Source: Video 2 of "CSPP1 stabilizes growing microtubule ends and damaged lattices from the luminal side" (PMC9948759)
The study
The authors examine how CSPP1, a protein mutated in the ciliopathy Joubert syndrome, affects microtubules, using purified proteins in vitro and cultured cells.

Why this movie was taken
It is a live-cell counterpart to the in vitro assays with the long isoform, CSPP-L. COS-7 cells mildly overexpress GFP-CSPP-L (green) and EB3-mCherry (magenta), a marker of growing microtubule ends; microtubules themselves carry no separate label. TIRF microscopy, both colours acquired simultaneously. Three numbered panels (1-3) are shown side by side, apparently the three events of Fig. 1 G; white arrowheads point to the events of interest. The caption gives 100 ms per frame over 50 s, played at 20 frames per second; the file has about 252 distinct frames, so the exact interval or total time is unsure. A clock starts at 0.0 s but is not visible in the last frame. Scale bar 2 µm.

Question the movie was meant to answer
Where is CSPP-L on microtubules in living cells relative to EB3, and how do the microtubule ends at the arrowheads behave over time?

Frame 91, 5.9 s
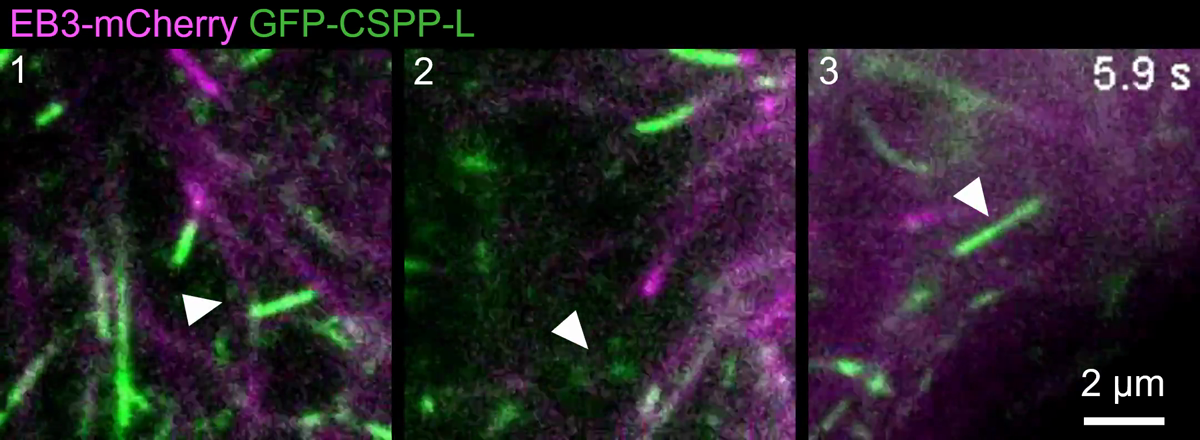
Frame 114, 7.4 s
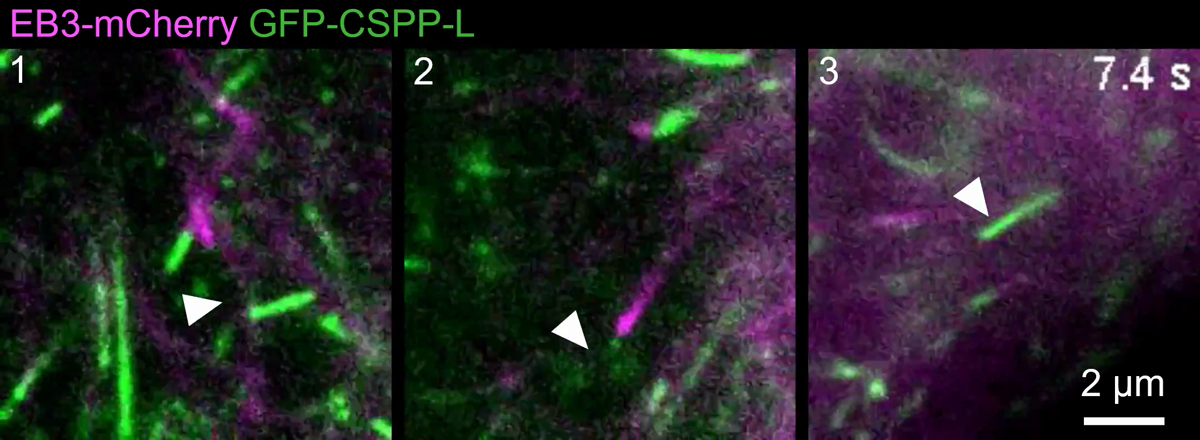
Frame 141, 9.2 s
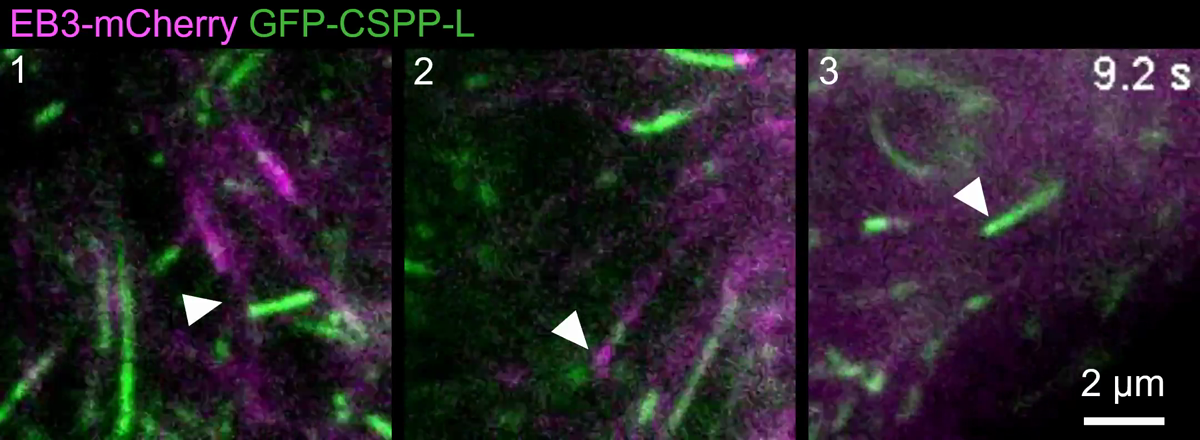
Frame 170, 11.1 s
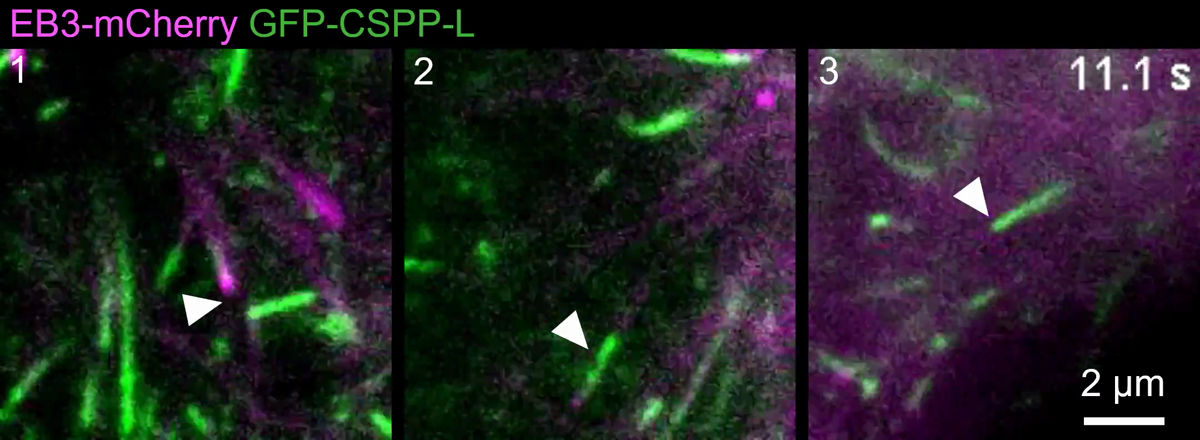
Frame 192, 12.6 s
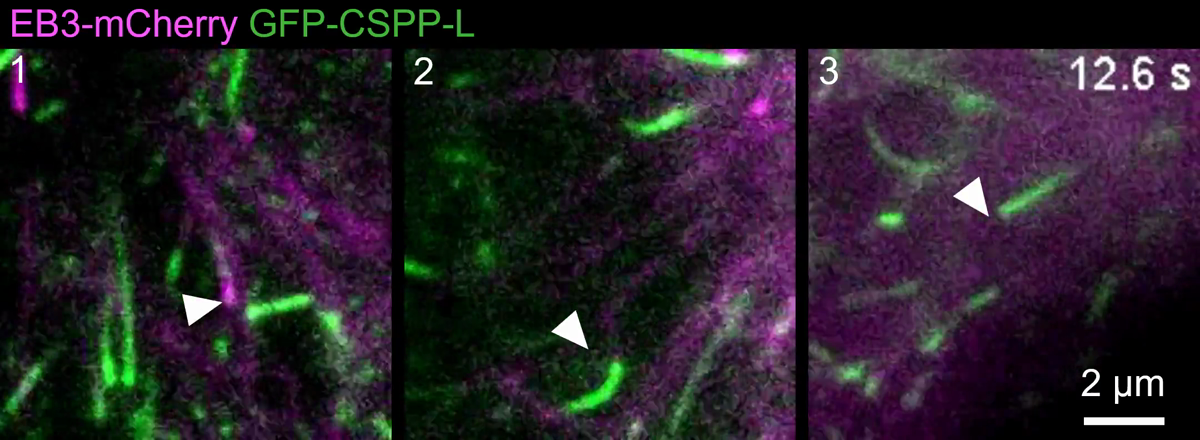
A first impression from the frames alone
The rear border of the new CSPP-L segment lies close to where the tip slowed, and the segment fills toward the tip. Seen: the tip slows at about 7-8.5 s. CSPP-L appears behind it, and the segment grows from under 1 µm to about 2 µm by 12.6 s. Before the segment bends, its rear edge stays near the place the tip occupied at about 8.2-8.5 s, while its front extends to where EB3 was last seen. Little spreads back onto the lattice built during fast growth. Inference: the binding substrate may be lattice assembled after growth faltered (open, defective or incomplete) rather than older lattice in general, so the patch would record a growth perturbation. Known from other work: CSPP1 has been reported to act from the microtubule lumen, so filling of 1-2 µm within about 4 s raises the question of how it enters.

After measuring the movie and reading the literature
CSPP1 loads just behind a faltering microtubule tip
On two of two microtubules traced in living cells as they gained the protein CSPP-L, it settled near where the growing tip had just slowed and left the older tube bare, which the authors' own paper already largely shows.

The marked microtubule in panel 2 stops growing soon after it gains a bright CSPP-L segment. The first reader proposed that the segment's rear border marks where growth faltered, that lattice built after that point is what binds, and that filling raises a puzzle about entry into the tube.

What could not be tested comes first. The movies carry no tubulin label beside EB3, no luminal readout and no induced slowing, so cause and route of entry rest on the paper.

In panel 2 the tip grew at about 1 µm/s, slowed near 6.75 s to about 0.4 µm/s, then re-accelerated to 0.8 µm/s while EB3 faded by more than half. CSPP-L appeared at about 8.4 s with its rear edge at 3.4 µm, where the tip first slowed, not where it was at 8.2-8.5 s as the reader wrote. The lattice behind gained nothing. The microtubule slid forward at 10.0-10.4 s, so lengths read from stills mix growth and movement. Panel 1 agrees on the border: the tip slowed at 1.3-1.7 µm and loading began at 1.7 µm. That is 2 of 2 cellular loading events, both chosen by the authors. A third comet slowed without a lasting patch, so slowing may not be sufficient.

Three results go against a simple reading. On one in vitro microtubule, 0 of 4 rear borders match the slowing point; all lie 0.33-1.27 µm behind it on fast-built lattice, though 66% of that green signal is clipped. Lattice built after re-acceleration loads in panel 2 but not in panel 1. And the steady 1-2 s lag behind the tip in panel 2, which would point to end-on loading, becomes 0.6-6.3 s in panel 1, so it is not a rule.

The entry puzzle is therefore eased rather than solved. Panel 2 loading follows the tip in order, with two maxima before the gap fills, but a one-way spread at constant speed fits its timing equally well. The paper's low lateral mobility and its argument that luminal diffusion is slow favour binding near the end.

Most of this is already printed. Fig. 1 H panel 2 is a kymograph of this event. The text states that binding starts near growing ends, that zones stay confined, and that perturbed growth with EB3 loss is the trigger. Densities appear only in closed tubes, against open lattice as the bound state. A later study by the same group repeats the preference for perturbed ends. What is left is a small unresolved point: border at slowing in cells, ahead of slowing in vitro.

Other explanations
1. Entry at one site, then axial spread along the lumen. For: in panel 2 a constant-speed fill (0.54-0.93 µm/s) fits as well as a fixed lag, and the fixed lag fails in panel 1. Against: no backward spread in 2 of 2 events; a second maximum ahead of the unfilled gap; little lateral mobility in the paper. Likelihood 0.1.

2. Border set by the onset of a binding-competent tip state (or by reach behind the tip at EB3 loss), which may precede slowing, rather than by the slowing site. For: 4 of 4 V1 zones; in panel 2 the tip was already about 0.75 µm ahead when CSPP-L appeared. Against: in cells the border sits at the slowing site in 2 of 2. As sub-versions of the best explanation these stand about even.

3. Focus or TIRF-depth change. EB3 dims while green brightens on the same microtubule; a shared z shift would not do this. Likelihood 0.03.

4. Sliding mistaken for growth. The fixed rear edge excludes it at 8.4-9.9 s; a real slide occurs at 10.0-10.4 s. Likelihood 0.05 as the main cause.

5. Transfer from the green haze beside the panel 2 path. The rear edge lies at its border, but loading covers the whole segment and panel 1 loads too. Likelihood 0.05.

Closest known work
Nearest: PMC9948759 (opened; the source): same event plotted, same mechanism proposed. Left over: only the border-to-slowing and lag measurements. PMC12170345 (opened at search-term passages; Saunders 2025): CSPP1 prefers ends undergoing growth perturbation and forms discrete accumulations that slow growth and cause pauses; in vitro, no border measurement found in the passages read. PMC11492122 (opened; commentary on Wang et al. 2024): CSPP1 at EB3-decorated plus ends and minus ends in cells; nothing on zone borders. PMC11285173 (Wang 2024) could not be opened. Rai et al. 2020 on taxanes is known only as cited by the source; two searches did not find it.

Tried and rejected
Fixed lag behind the tip as a general rule: tight in panel 2, rejected by panel 1 (0.6-6.3 s) and by V1, where the fast-built lattice has a median lag of 4, 8 or 14 s at three thresholds, and at the middle one 24 of 57 positions fill within 6 s but 20 of 57 take over 20 s or never fill. Lag against constant-speed fill in panel 2: not separable. Slow growth as sole substrate: 1 cellular event for (panel 1), 1 against (panel 2). V1 overall speed-to-CSPP anticorrelation (rho about -0.72, one microtubule, autocorrelated and clipped; its p-value means nothing) agrees with the paper, but 0 of 4 borders sit at slowing. Second panel 2 comet: first path crossed the arrowhead; the redrawn path shows slowing and EB3 loss at 19.4-20.6 s with green at most 35 and no lasting patch. V5: laser damage, no marked growing tip, not measured.

